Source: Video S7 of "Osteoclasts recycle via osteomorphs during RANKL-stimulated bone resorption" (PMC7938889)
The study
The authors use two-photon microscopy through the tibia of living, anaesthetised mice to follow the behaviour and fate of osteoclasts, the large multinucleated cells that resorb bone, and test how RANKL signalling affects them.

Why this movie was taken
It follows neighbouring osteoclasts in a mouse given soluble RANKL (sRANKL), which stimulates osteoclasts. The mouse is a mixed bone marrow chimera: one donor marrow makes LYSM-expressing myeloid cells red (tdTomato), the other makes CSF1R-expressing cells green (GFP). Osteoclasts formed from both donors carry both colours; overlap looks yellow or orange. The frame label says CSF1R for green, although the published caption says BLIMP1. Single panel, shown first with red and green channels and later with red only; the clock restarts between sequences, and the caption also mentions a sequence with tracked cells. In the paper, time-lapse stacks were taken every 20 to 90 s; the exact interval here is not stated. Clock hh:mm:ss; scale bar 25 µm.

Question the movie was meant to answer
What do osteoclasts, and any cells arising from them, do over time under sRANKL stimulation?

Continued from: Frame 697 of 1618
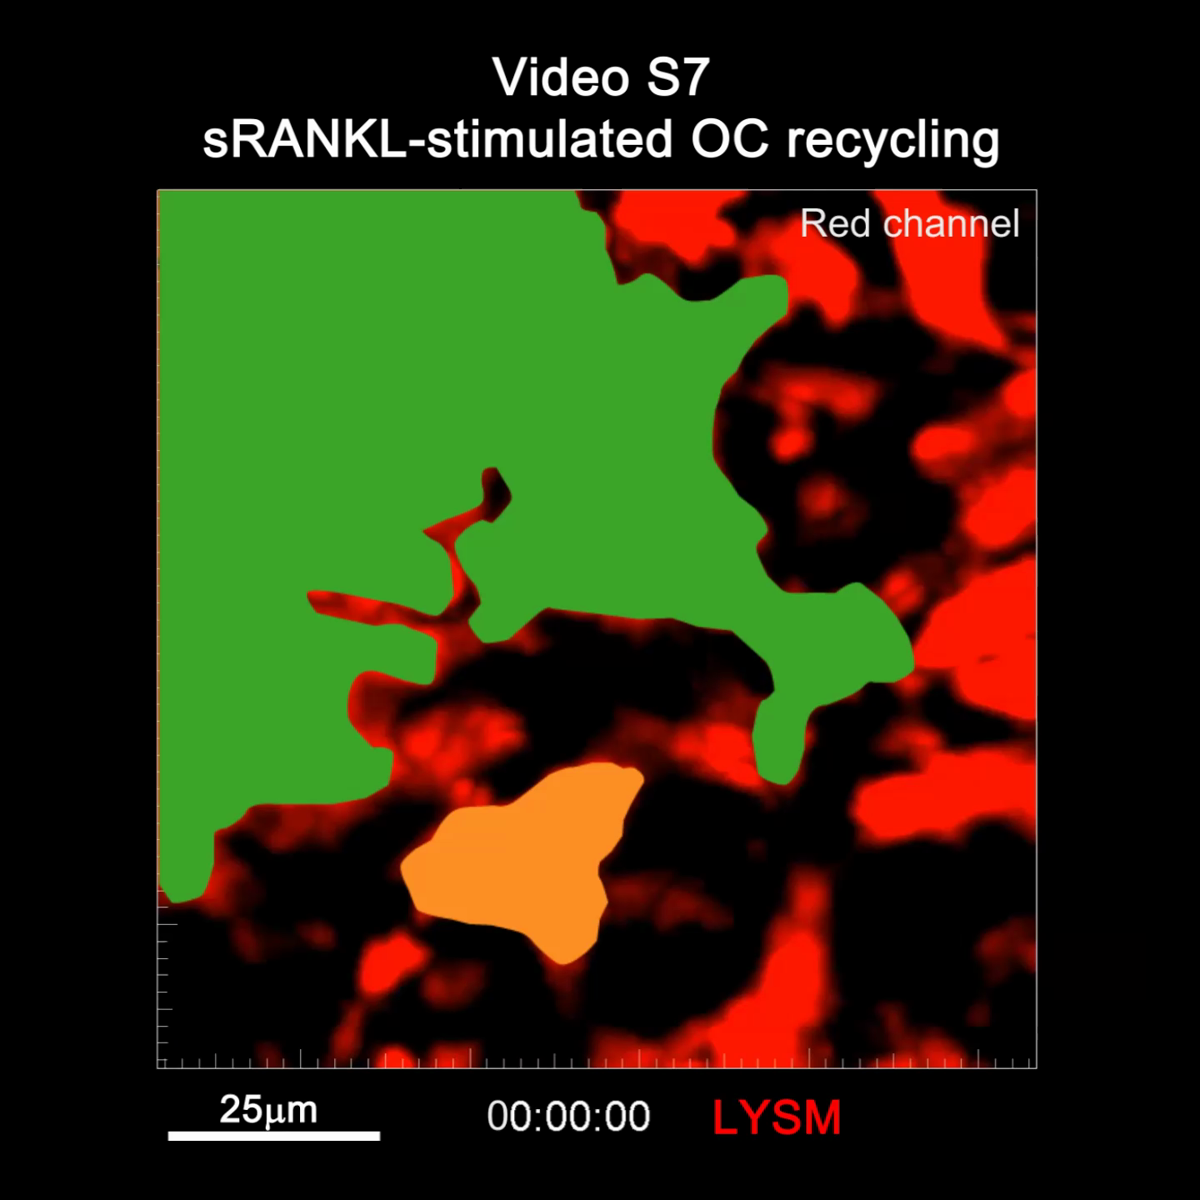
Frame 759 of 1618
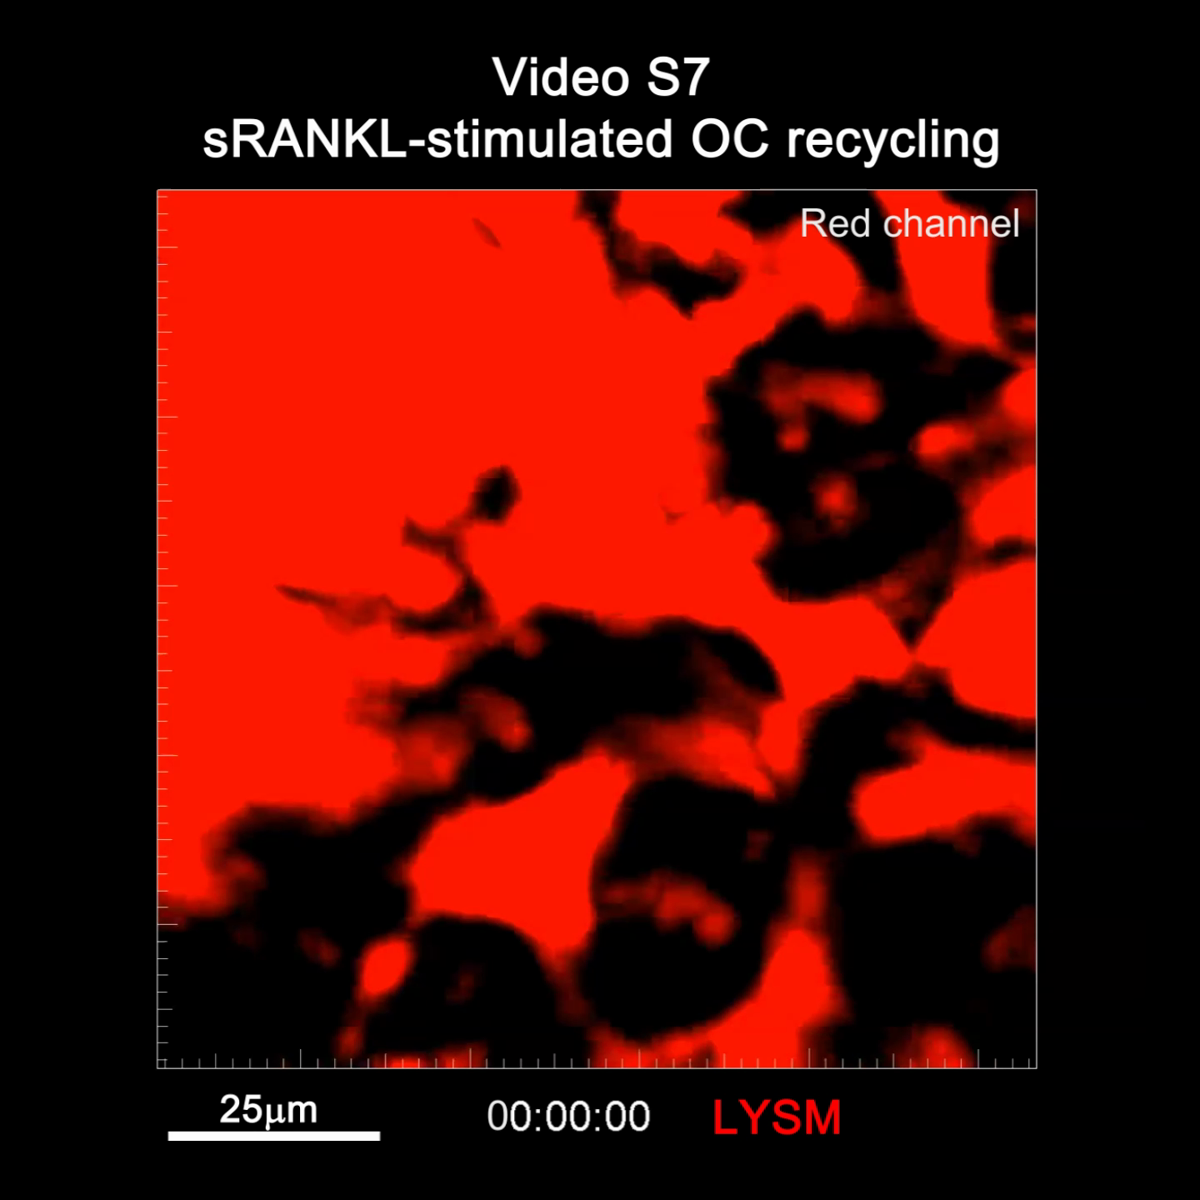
The osteoclasts have moved on by one image although the clock still reads zero: with the drawn fills gone, this is the same picture that carried the 12-minute label in the first showing. The changed dim LYSM-positive patches are therefore real rearrangement, probably thin protrusions or cell parts crossing the optical plane, rather than a display difference. They differ from the opening image about as much as one ordinary step, so the true interval was probably much shorter than 12 minutes, and early clock times are only loosely tied to the cells.

The bare LYSM-tdTomato signal lets us test the authors' map. It supports treating the angular cell as separate at the start, because an unlabelled gap parts most of it from the left mass and the arm, although dim patches lie between. The large osteoclast's outline is less secure. Its signal runs on into the neighbouring LYSM-positive mass above the arm, where the fill simply stopped, and the arm's outer tip touches another bright cell at a narrow point. The branching cleft also ends inside saturated signal, so it could be an infolding of one syncytium or a partly hidden border between cells. The arm's later parting is therefore still not proven fission.

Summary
Osteoclasts form by fusion of myeloid precursors, and RANKL promotes their formation and resorption. Under sRANKL, this LYSM-tdTomato-positive territory was far from static. It withdrew from its lower middle by about 40 minutes, opening an unlabelled space. The lower angular cell, apart at time zero, made a wide junction with the left mass by about 64 minutes. The arm lost its upper bridge between 1:28 and 1:42 and stood apart, about 44 µm long. It touched the left mass near 2:40, parted by 2:43, rejoined by 3:04-3:07 and was divided at a notch by 3:27, leaving a piece about 20 µm long. The lower cell's link to the left mass thinned to dim strands by 3:40. Actin-driven protrusion and actomyosin contraction probably drive these changes. Times are from the first showing; the second labels early images up to 12 minutes differently. There the authors mark the arm's parting as fission, its return as recycling, and both the notch division and the splitting of the lower region, including the lower cell, as fission.

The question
The movie answers largely, but by appearance. Frames 259 and 383 show the arm joined, then apart; 515 rejoined; 549 with its outer piece separated. This fits fission and re-fusion, known from other work: in culture, osteoclast bodies part and fuse again (PMC3349023), and a review of this study describes RANKL-regulated recycling (PMC9718877). The best hint of shared cytoplasm is the lower cell: no detectable CSF1R-GFP at time zero, clearly double-labelled at 3:42. That is not proof. Saturated tdTomato hides borders, and the whole field jumps about 3 µm at 1:28, 2:24, 2:48 and 3:27, so the notch division fell across a break. The arm's first release and its rejoining were watched without jumps. I saw no clear osteoclast death. Without an untreated control here, these events cannot be attributed to sRANKL.

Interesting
First, the territory shifts as a whole: by 3:25 its upper edge has retreated roughly 20 µm, after allowing about 5 µm for field jumps, and the left mass has spread about 19 µm down into space where CSF1R-GFP cells lay at the start. This could be migration to fresh bone. I am fairly sure of the shift, less of its cause; bone second-harmonic signal and a resorption probe in full stacks would test it.

Second, a round, CSF1R-GFP-rich body apparently persists beside the left mass throughout, within about 1 µm of its starting place once field jumps are removed, shrinking from about 9 to 7 µm. It could be a docked precursor that does not fuse, or an engulfed cell. I am fairly sure it persists, unsure of its identity; membrane, nuclear and death markers would help.

Third, CSF1R-GFP is patchy: the lower cell gained it, yet the left mass it had joined shows almost none. Cytoplasm may mix poorly, or several cells may be pressed together. I am sure of the patchiness only; photoactivating GFP in one lobe would show whether it spreads across new junctions.

